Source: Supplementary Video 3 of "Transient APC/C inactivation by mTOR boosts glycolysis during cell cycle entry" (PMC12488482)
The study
The authors use live single-cell imaging and biochemistry to follow the activity of the ubiquitin ligase APC/C when non-transformed human breast epithelial cells (MCF-10A) leave quiescence, and test which kinases and phosphatases act on it.

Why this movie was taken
It is part of a test of whether protein phosphatases affect APC/C activity after mitogen stimulation. Cells were starved of mitogens for 48 h. Three panels, by label: left, quiescent (presumably left without mitogens); middle, mitogen-stimulated; right, mitogens plus a phosphatase inhibitor (sodium fluoride and sodium orthovanadate). The grey signal is a geminin fragment fused to mCherry, made constitutively and degraded when APC/C is active, so it becomes brighter when APC/C activity falls. White outlines are nuclear masks from H2B-mTurquoise. One frame every 12 min, ×10 objective; printed clock 00:00 to 12:00 (hours). Scale bar 10 µm according to the caption.

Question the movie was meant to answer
How does the reporter signal in the nuclei change over 12 h in each condition, and does the phosphatase inhibitor make a difference?

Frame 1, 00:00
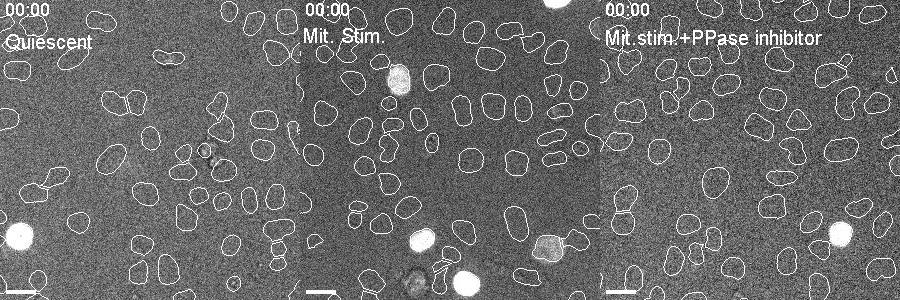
These MCF-10A breast epithelial cells have spent 48 h without mitogens, and almost all of them hold APC/C active. APC/C is a ubiquitin ligase that, with its activator Cdh1, marks geminin and other cell-cycle proteins for the proteasome in quiescence and G1. The geminin–mCherry fragment is made all the time, so its nuclear level reflects the balance of synthesis and destruction. In nearly every outlined nucleus, in all three panels, it is no brighter than background, and the close-up of the inhibitor panel shows the same, so destruction is winning.

A few nuclei are already bright: one each in the quiescent and inhibitor panels, and several of varying intensity in the mitogen panel. These cells probably never left the cycle and sit in S or G2 with APC/C off; they cannot be a response to stimulation if the clock starts there.

In other work, mitogens activate CDKs, whose phosphorylation of Cdh1 weakens APC/C, and phosphatases can reverse this. Fluoride broadly inhibits serine/threonine phosphatases, orthovanadate tyrosine phosphatases. If phosphatases restore APC/C after mitogens arrive, blocking them should let the reporter accumulate sooner, higher or for longer. The three populations start from much the same low baseline.

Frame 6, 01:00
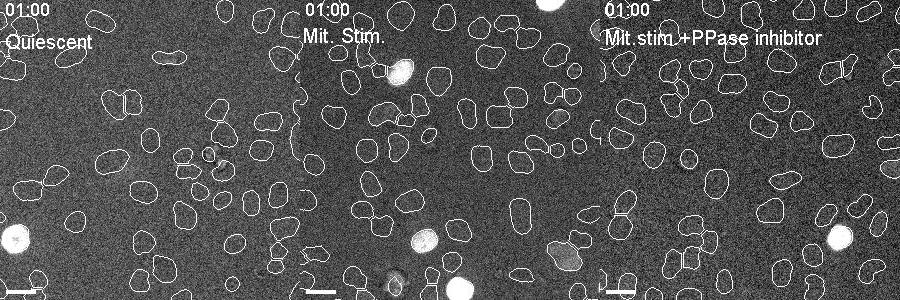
One hour in, APC/C still wins in nearly every cell: the geminin–mCherry fragment is destroyed as fast as it is made, and the previously dark nuclei show no clear rise with or without the phosphatase inhibitor. The background also darkens between cells, most in the inhibitor panel, so that fading is not reporter loss. Blocking phosphatases therefore does not switch APC/C off at once. Inhibitory phosphorylation probably has to build up first, and new reporter then needs time to accumulate.

The mitogen-stimulated cells already sense the signal in another way: their nuclei shift about twice as far per frame as the almost stationary quiescent ones. Cells that also receive the inhibitor move less than those given mitogens alone, so it may dampen part of the mitogen response. In other work, MCF-10A migration in EGF needs the EGF receptor (PMC1524963), which fits, but motility does not report APC/C activity.

Most cells that began bright stay so, with APC/C still off. The upper bright cell in the mitogen panel gains signal at constant nuclear size, so its reporter is really accumulating. The large intermediate nucleus low in that panel does the opposite: it dims by about a third while its outline widens, through renewed degradation, dilution or flattening.

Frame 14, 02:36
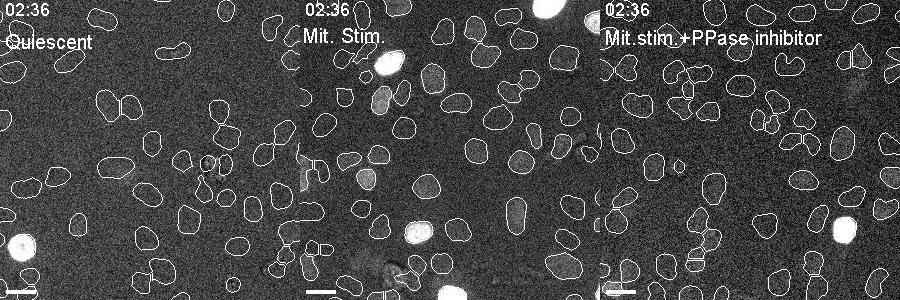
Mitogen-stimulated cells are tipping the balance from geminin destruction to accumulation, suggesting partial loss of APC/C activity. The shift starts about 01:30 and is broad: by 02:24 more than half of the nuclei stand above their local background, against almost none in quiescence. Two nuclei below the bright upper cell lead, climbing steadily from near baseline between about 01:12 and 02:36. Their outlines shrink somewhat, but the gain is larger, so reporter really accumulates. The rest rise faintly or stay dark, so cells respond unevenly. The weak signal, far below that of the already-bright cells, fits gradual inhibition rather than a complete switch-off. Mitogens could also boost reporter synthesis, which this movie cannot exclude. Probably an early mitogen-activated kinase is weakening APC/C-Cdh1.

Quiescent nuclei remain dark, so the new rise tracks with mitogens. With phosphatases inhibited, the nuclei rise at the same time and in about the same proportion, though fewer climb strongly. Blocking phosphatases therefore neither speeds nor prevents this first loss of activity. Not every cell climbs: the large intermediate nucleus low in the mitogen panel keeps dimming as it widens.

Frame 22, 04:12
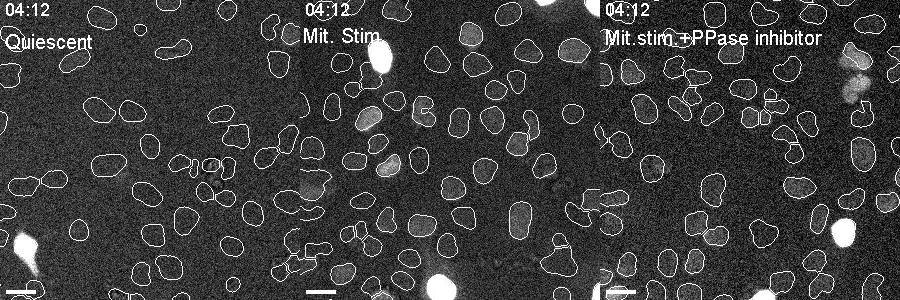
In mitogen-stimulated cells, the early reporter rise has reached its height: about two thirds of nuclei stand above background, the median has levelled off since about 03:00, and two nuclei near the upper edge still brighten at nearly constant size. The leaders stay far below the saturated cells. This favours partial APC/C inhibition, shared by most cells but uneven in depth. One originally bright cell goes the other way, losing about three quarters of its signal between 02:36 and 04:12 while its nucleus keeps its shape and does not divide. So steep a fall suggests active destruction, so APC/C has probably been reactivated there without mitosis.

With phosphatases inhibited, the rise has caught up: more than four fifths of nuclei are now raised and the typical level is passing that of mitogens alone. The two populations climbed alike until now, so this is the point where they may begin to part. A pair near the upper edge climbs much more, but their lobed, changing shapes make stress or death possible.

Quiescent nuclei stay dark. Their one bright cell, round with a dark centre until about 03:48, then stretches into a tailed shape without losing signal or visibly dividing; delayed mitosis or death could explain this.

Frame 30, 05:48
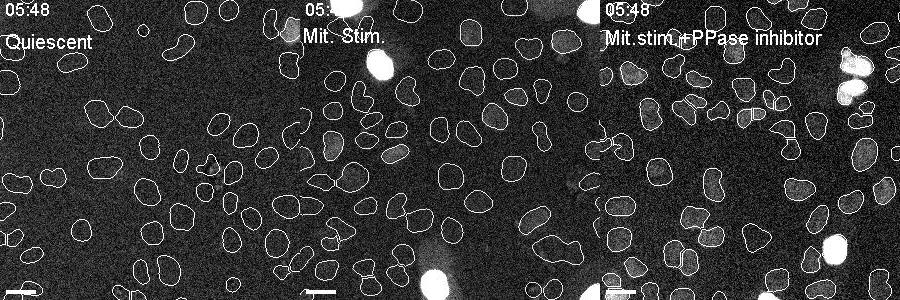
APC/C is regaining the upper hand in mitogen-stimulated cells: the share of clearly raised nuclei falls by about half, the two early leaders lose some 40% of their signal after 04:24 without dividing, and the nuclei near the upper edge dim too. The mitogen-driven inhibition is therefore reversible, though flattening of moving nuclei or reduced reporter synthesis could contribute.

With phosphatases inhibited, the fall does not come. The nuclei keep brightening, and by 05:48 the typical treated nucleus carries about three times the signal of one given mitogens alone, with its size little changed. The difference lies in persistence rather than in starting time, and would fit phosphatases normally undoing inhibitory phosphorylation, probably on Cdh1. The lobed pair climbs to near saturation, but stress or death remains possible there.

In quiescence, the old bright cell rounds up at 04:24, and one frame later, at 04:36, two small, nearly dark nuclei lie in its place. This is a delayed division rather than death: within 12 minutes APC/C destroyed nearly all the reporter as the cell left mitosis. Most other nuclei stay dark, but one at the right edge climbs steadily to an intermediate level, so one starved cell appears to be losing APC/C activity without added mitogens.

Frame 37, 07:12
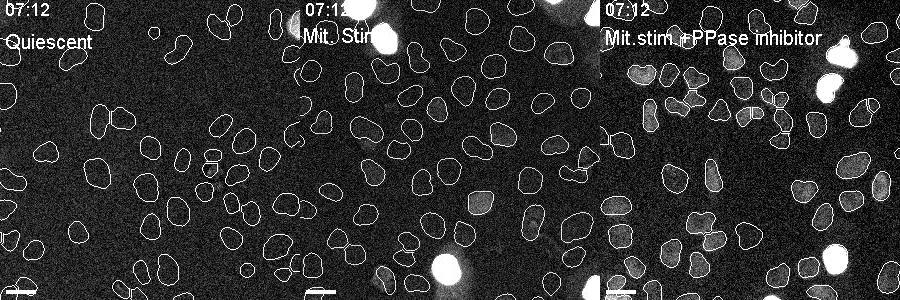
The stimulated populations have separated: with phosphatases inhibited, reporter keeps building up in most cells, while most cells given mitogens alone destroy nearly all of it. The median treated nucleus has risen by about a third since 05:48, to two or three times the height mitogens alone reached near 04:00. APC/C is probably restrained rather than fully off, because the climb is slow. This strengthens the case that phosphatases help reverse mitogen-driven inhibition, though broad inhibitors could also alter reporter synthesis or proteasome function. The treated cells also stay almost as still as quiescent ones, while cells with mitogens alone move faster than before, so the drugs disturb more than APC/C.

Recovery is not uniform with mitogens alone. Most nuclei are near background, but one right of centre, faint at 05:48, rises from about 06:24 and stands out by 06:48. Its size stays the same, so the reporter is really accumulating.

The bright lobed pair reaches saturation, draws apart and becomes smoother, and neither nucleus fragments. That makes imminent death less likely, although stress remains possible, and they are not typical of the population. Quiescent nuclei remain dark except the one at the right edge, which continues toward saturation: a rare starved cell probably losing APC/C activity.

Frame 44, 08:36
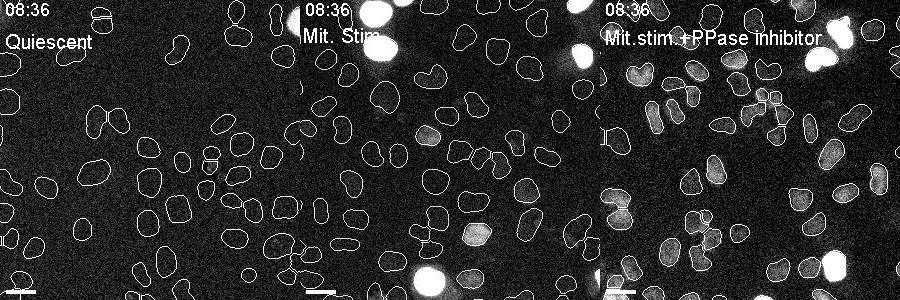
APC/C restraint is deepening with phosphatases inhibited: nearly every nucleus now carries reporter, and the median level rises by about half since 07:12. Nuclei shrink by roughly an eighth over the same time, so concentration contributes, but the gain is larger and most of it is real accumulation. The indented nucleus near the saturated pair stays dim. The climb is still gradual, consistent with continued partial inhibition of APC/C rather than a shared complete switch-off.

With mitogens alone, most cells still destroy the reporter, but a few depart. The nucleus right of centre nearly triples its signal at almost constant size. A second, faint at 07:12, climbs steadily to an intermediate level; its outline shrinks by about a fifth, too little to explain the gain. A third, near the lower edge, brightens from about 08:12, and a fourth, above the brightest riser, is weakly raised. These cells are probably losing APC/C activity individually, perhaps on the way to S phase, although DNA replication is not reported here. The saturated nucleus at the right edge moved into view already bright, so it is not a new responder.

Quiescent nuclei remain dark except the one at the right edge, now nearly saturated.

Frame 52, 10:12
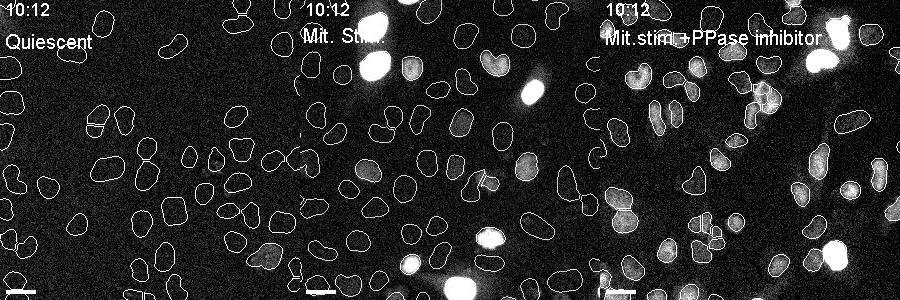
Individual mitogen-stimulated cells are now losing APC/C activity one after another, in what looks like a second, stronger phase after the weak early rise faded. The nucleus right of centre climbs from intermediate to near saturation without matching shrinkage, so real accumulation dominates. A round nucleus and an indented one rise steadily from faint to intermediate. A nucleus near the lower edge also becomes very bright, but it shrinks markedly, so concentration contributes. Most neighbours stay dark. In other work, CDK2 activity and Emi1 switch APC/C-Cdh1 off around S-phase entry (PMC8343065); that is probably what happens in the steepest risers.

With phosphatases inhibited, nearly all nuclei keep climbing, but several times more slowly than the steepest mitogen-only cells, and few approach saturation: restraint is widespread yet still partial. Many treated nuclei become smaller, and a crowded cluster brightens as its outlines overlap, so shrinkage, stress or overlap inflates some signals. The treated cells still barely move, while cells with mitogens alone now migrate about six times as far per frame, so the drugs block other mitogen responses too.

Most quiescent cells keep destroying the reporter. The bright one leaves at the right edge, and a large nucleus near the lower edge, dark until about 08:48, rises to a clear intermediate level.

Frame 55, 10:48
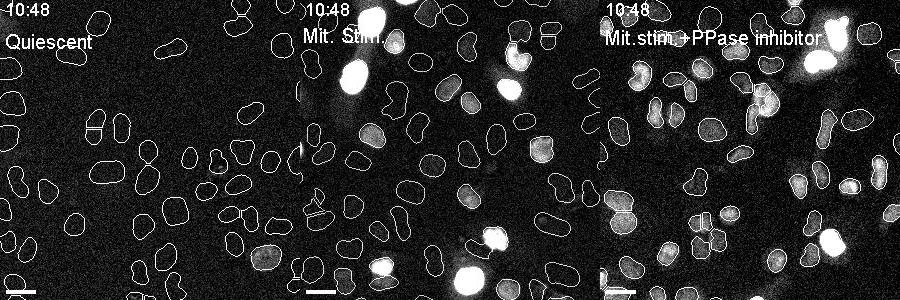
In the mitogen-stimulated population, more cells are individually letting reporter synthesis outrun destruction, which extends the second phase of APC/C loss. The indented nucleus beside the saturated cell brightens in every frame, reaching near saturation without a matching loss of area. Another, weakly raised at 10:12, reaches a clear intermediate level by 10:48; it shrinks only a little at the end, so accumulation probably dominates. Adjacent nuclei stay dark despite sharing the same medium, so each cell probably crosses its own threshold, perhaps set by CDK2 activity. The nucleus near the lower edge that had shrunk widens again yet stays saturated, so accumulation now explains it better than concentration.

With phosphatases inhibited, most cells hold their partial APC/C restraint at a level that has stopped climbing, with no comparable wave of steep rises. One nucleus dims as it stretches and another as it spreads, so nuclear shape probably contributes to signal differences there.

Most quiescent cells continue degrading the reporter, but the large nucleus near the lower edge brightens in nearly every frame, gaining about 40% in 36 minutes at much the same size. This starved cell is therefore losing APC/C activity too, more slowly than the steepest mitogen-stimulated cells.

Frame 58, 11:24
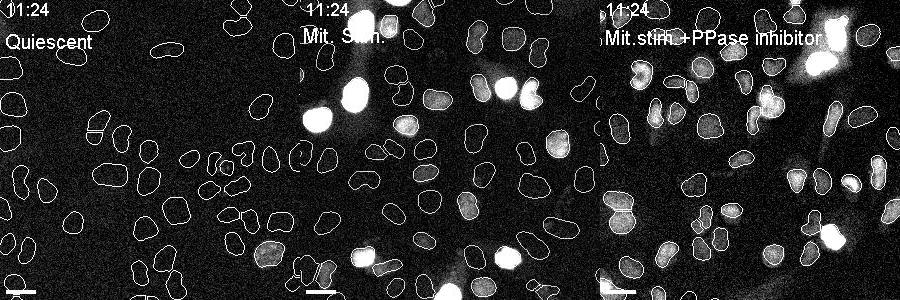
Mitogen-stimulated cells keep crossing into stronger APC/C loss one at a time. The round nucleus below the upper saturated cell brightens from intermediate to bright by 11:24; it shrinks by perhaps a fifth, too little to explain the gain, so the reporter is really accumulating. Its neighbour to the right edges upward at nearly constant size, and the indented nucleus beside the saturated cell now saturates. A fainter nucleus also brightens but narrows as it moves, so concentration may contribute there. Nearby nuclei remain dark, which still favours individual thresholds. The saturated cell at the left edge migrates in already bright, so it is not a new responder.

With phosphatases inhibited, most cells hold their signal without a further rise, consistent with sustained partial restraint of APC/C. Signal fills the angular cell bodies around the saturated pair. Fainter haze trails the brightest cells in the mitogen panel too, so this is probably the small cytoplasmic share of a very abundant reporter, though glare or leakage from stressed nuclei could add to it.

Among quiescent cells APC/C still dominates, with one exception: the large nucleus near the lower edge keeps brightening, by about a quarter since 10:48, while its outline shrinks slightly.

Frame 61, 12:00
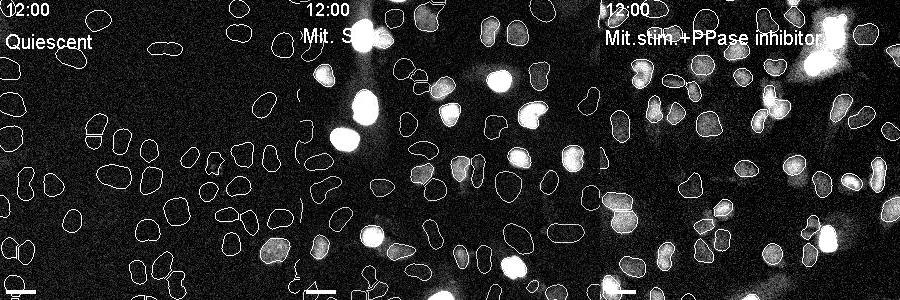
Mitogen-stimulated cells are still crossing individually into strong APC/C loss as the movie ends. The nucleus left of the upper saturated cell's earlier position migrates below it and goes from intermediate to near saturation in 36 min; it becomes more compact, but too little to explain the whole gain. The round nucleus near the left saturated pair also nears saturation while shrinking modestly, and its neighbour brightens as it narrows. Adjacent nuclei stay dark. One nuclear mask splits briefly and rejoins, so that cell did not divide.

Inhibitor-treated cells mostly keep their intermediate signal. Quiescent cells keep destroying the reporter, except the large nucleus near the lower edge, which is now fairly bright.

Over 12 h, mitogens alone gave a weak, reversible rise in most cells, then steep, asynchronous rises in a subset. Inhibition left the start of the first rise unchanged but removed its reversal, so nearly all cells climbed slowly to an intermediate plateau, consistent with phosphatases opposing APC/C inactivation. The steep phase probably needs CDK2 and Emi1, which the inhibitors may hinder, as they also suppress mitogen-driven migration. Without an inhibitor-only quiescent control, stress or altered reporter turnover remains possible.

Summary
MCF-10A cells in quiescence keep APC/C active, so the geminin–mCherry fragment is destroyed as fast as it is made and nearly all nuclei start dark (00:00). Without mitogens that balance holds for 12 h in almost every cell. The exceptions are one leftover bright cell that divides between 04:24 and 04:36, losing its reporter within 12 minutes, and two nuclei that rise on their own: one nears saturation by about 08:36, the other starts near 08:48 and is fairly bright at 12:00.

After mitogens, reporter rises from about 01:30 in most cells, levels off between 03:00 and 04:12, and fades by 05:48–07:12, which suggests a weak, reversible restraint of APC/C. From about 06:24 individual cells climb again, and from about 10:00 many approach saturation while neighbours stay dark. In other work, CDK2 and Emi1 shut APC/C-Cdh1 off near S-phase entry (PMC8343065), which probably explains these steep rises.

With phosphatases also inhibited, the first rise starts at the same time but does not reverse. From about 04:12 it exceeds that of mitogens alone, keeps growing until about 10:24 in nearly all cells, then levels off, with few nuclei saturated. Phosphatases therefore probably help cells reverse early APC/C inhibition.

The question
Largely answered. Quiescent nuclei stay dark, with two exceptions. Mitogen-stimulated nuclei rise weakly (03:00–04:12), mostly return near baseline (07:12), then brighten strongly in a subset (10:48, 12:00). The inhibitor makes a difference: at 07:12 over four fifths of treated nuclei are clearly raised, against about one in eight with mitogens alone, and by 10:12 the median treated nucleus is at least five times the mitogen-only peak. Fewer become saturated.

Companion movies of the study fit this. A traced cell loses APC/C activity after about 2 h, regains it by 10 h, then loses it for longer. Most nuclei stay near baseline with rapamycin or CDH1(T129A), but remain raised with CDH1(T129D), which points to phosphorylation of CDH1 downstream of mTORC1 as what phosphatases reverse.

The movie supports phosphatases opposing APC/C inactivation but does not prove it. The inhibitors are broad and also suppress migration, there is no inhibitor-only control, treated nuclei shrink by about a fifth, and reporter level also depends on synthesis. One small field per condition, with signal clipped at both ends of the display, limits the comparison.

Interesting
1. Phosphatase inhibition seems to separate partial from full APC/C loss: treated cells climb several times more slowly than the steepest mitogen-only cells and stop at intermediate signal. Partial restraint may not suffice for S-phase entry, or the inhibitors may block CDK2 activation, as they block migration. Confidence is moderate; a CDK2 sensor, EdU labelling and longer imaging would test it.

2. In the mitogen panel, one initially bright cell loses about three quarters of its signal between 02:36 and 04:12 without dividing or changing nuclear size. It may have reactivated APC/C in G2 and left the cycle with doubled DNA. Active destruction is likely, its cell-cycle state a guess. Tracking DNA content from H2B intensity, with p21 and cyclin B reporters, would help.

3. Neighbouring mitogen-stimulated cells diverge sharply at 10:48–12:00 in the same medium, and two starved cells lose APC/C activity without added mitogens. Differences in p21, p27 or depth of quiescence could set individual thresholds (PMC8343065 discusses p21 and p27). The divergence is clear, but its cause is a guess. Tracking each cell from the early rise, then staining those proteins, would show whether early responders commit first.

